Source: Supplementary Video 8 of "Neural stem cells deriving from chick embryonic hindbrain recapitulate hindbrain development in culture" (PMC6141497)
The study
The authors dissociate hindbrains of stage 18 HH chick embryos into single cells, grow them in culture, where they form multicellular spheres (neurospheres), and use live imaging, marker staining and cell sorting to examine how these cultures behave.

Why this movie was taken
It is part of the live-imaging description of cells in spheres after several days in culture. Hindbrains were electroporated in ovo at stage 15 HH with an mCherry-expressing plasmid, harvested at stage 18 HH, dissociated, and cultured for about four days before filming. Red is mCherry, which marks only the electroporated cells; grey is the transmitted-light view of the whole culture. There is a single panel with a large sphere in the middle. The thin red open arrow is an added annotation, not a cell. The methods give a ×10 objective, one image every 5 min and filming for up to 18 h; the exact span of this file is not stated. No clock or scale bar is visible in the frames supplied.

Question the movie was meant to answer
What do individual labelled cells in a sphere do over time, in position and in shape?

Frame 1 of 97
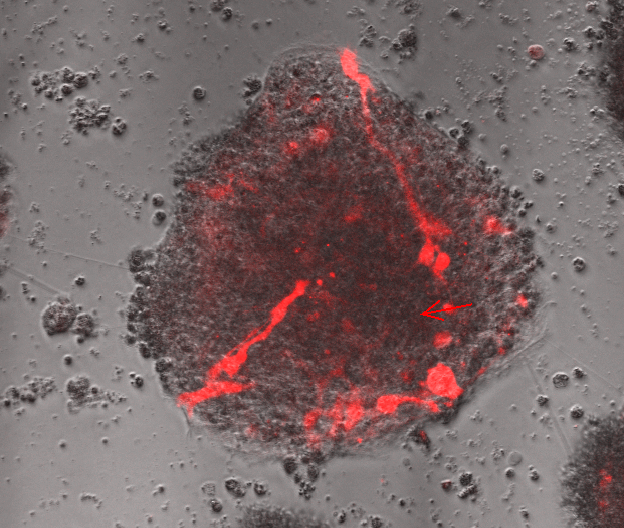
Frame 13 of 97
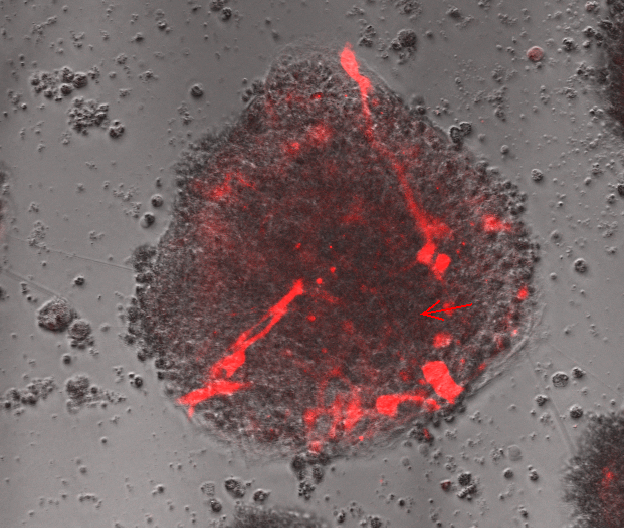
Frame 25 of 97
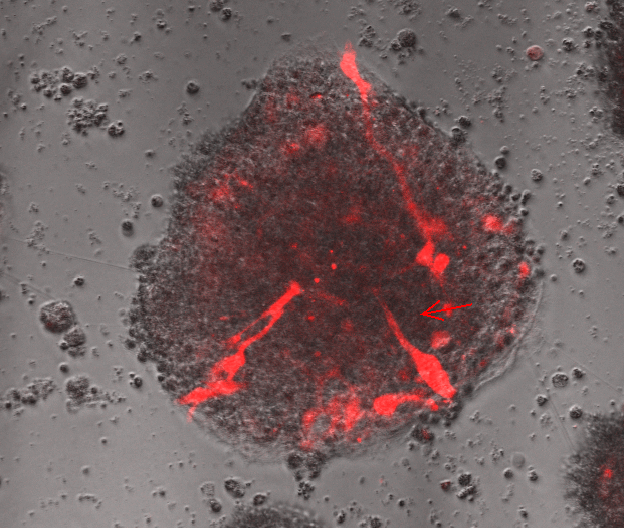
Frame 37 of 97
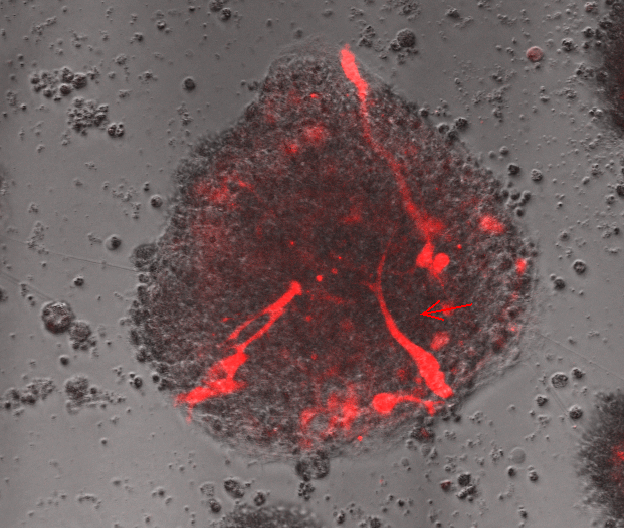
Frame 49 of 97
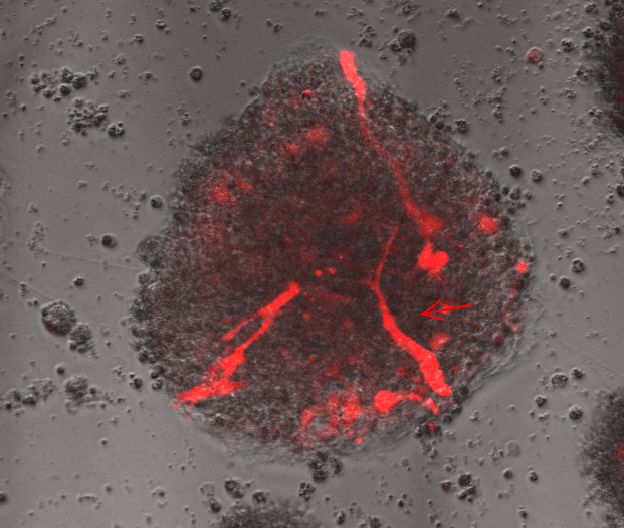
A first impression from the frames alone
The thick process follows a route already marked by faint threads. Seen: faint, nearly parallel mCherry threads lie inward of the compact marginal cell before its process arrives. The tapering process then advances along them, and the later slender branch follows a visible continuation. The process is broad and tapered, without an obvious large growth cone at this resolution. Established: some radial progenitors keep a very thin fibre during mitosis and refill it later. Inference: what looks like a new neurite may be re-expansion of a retained process, or growth along another labelled cell's fibre.

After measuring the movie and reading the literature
A "new neurite" thickens along existing threads
In one cell of one chick brain-cell sphere, the thick process that appears to sprout from a rounded cell spreads along very thin fluorescent threads already there; it may be refilling a fibre kept through rounding, although a join between thread and cell was not shown at the roundest stage.

One test went against the attractive reading and comes first: when the cell is roundest (frames 3-6) no thread can be followed across the gap to it above chance. The gap is bridged by frames 10-13. All that follows concerns one cell in one movie.

The movie is presented as a neurite growing over the surface of a hindbrain neurosphere. The first reader noticed that the thick process seems to follow faint threads already in place. That is correct. Averaged red frames show thin lines inward of the compact cell well before its process emerges. One thread is above chance in frames 1-2 (4.3 against a 99th percentile of 2.6); the second is convincing only from frames 6-8. A distal part is absent in frames 1-2, detectable from frames 3-4, and reached by the thick front only at frames 32-37. Drift is below a pixel. Line segments on this route at least double in contrast by frames 13-16 in 5 of 8 cases, against 5 of 42 elsewhere, three of those elsewhere lying close to its distal end.

The cell is roundest at frames 4-6, elongates from frame 7 and shows concave flanks from frame 8, with only a shallow waist. From frame 17 a broad front advances between the threads at a near-constant 5.8 pixels per frame, the lines meeting it like a fork. A side branch does leave the line. Late on, a second process separates from the first.

My preferred explanation, at about 60%, is that the cell rounded up, kept thin fibres and refilled them. What is seen is that threads precede the front. That they belong to this cell, that it divided, and that it resembles radial glia are untested: there is no nuclear marker, the movie starts after rounding began, and clipping prevents a test of conserved signal. Growth along another cell's fibre, or along a recent precursor neurite, remains possible; the two lines may be edges of one flat process.

The passages of the paper read do not discuss this. Figure 3B shows the same cell with a two-lobed body, the threads invisible at its contrast. The nearest known behaviour is dividing human radial glia, whose fibre thins almost to invisibility and thickens again afterwards. What remains new is the setting, and a caution that "neurite extension" may be the wrong label for this cell. Three other movies, sampled, offered no comparable event.

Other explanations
1) Growth along ANOTHER labelled cell's fibre (20%). For: gap not bridged at the roundest stage; many faint threads in the sphere; distal line runs towards the upper-right cells. Against: these segments brighten as this cell elongates while most others do not, and no separate line persists beside the process. 
2) Fresh outgrowth led by a thin precursor neurite put out before or during frames 1-9 (15%). For: distal part undetected in frames 1-2, near-cell brightening over frames 3-12, and the paper's own reading. Against: A mid-route detectable in frames 1-2 (p=0.025). 
3) Two lines are the edges of ONE flattened process: cannot be excluded, compatible with the main explanation. 
4) Drift, focus, noise or display (<5%); local focus change as the cell re-spreads not fully excluded. 
5) Rounding is non-mitotic contraction and re-spreading: about a quarter of the main explanation, undecided.

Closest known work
PMC5290330 (passages opened): nearest. In human radial glia the basal fibre stays through mitosis, thins until nearly undetectable except for varicosities, then thickens along its length in one daughter while the other grows a new fibre using the sister's as guide; earlier neuroepithelial cells retract fully and regrow with growth cones. Same: thin fibre beside a round cell, later thickening, second process alongside. Differs: human forebrain slices and organoids, 12 radial-glia-like primary cells plus organoid examples, division established. LEFT AS NEW: only the setting (a chick hindbrain neurosphere) and that the cell published as extending a neurite follows pre-existing threads, in one cell. 
PMC7619237 (passages opened): "isomorphic" divisions keep processes but evade rounding; this cell rounds. 
PMC5356445 (passages opened): a zebrafish telencephalic progenitor keeps its apical attachment in mitosis; no refilling in the passages read. 
PMC11098750, PMC2398773, PMC3179506: search hits only, not opened.

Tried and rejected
First random-path test along one central path was not significant before frame 9 (p 0.08-0.18): the path ran between the threads and the null included bright processes; replaced by traced threads with bright cells excluded. Tracing used frames 10-14, so only earlier frames are independent. 
Gap test at the roundest stage came out against continuity. The first base-rate test in a check failed to detect even the known threads and is void; redone with a line filter that does find them. 
Signal conservation: red clipped; connected-mask measure failed after frame 53, later values discarded. A check's front timing had a bright spot at s=75, omitted in the refit; its tip-centroid readout is not used. 
A clean one-to-two thread transition at the furrow is not claimed: weak paired peaks already exist in frames 1-2. 
Other cells in this sphere inspected (left paired process, upper-right pair, bottom round cell): 0 further round-then-refill events.

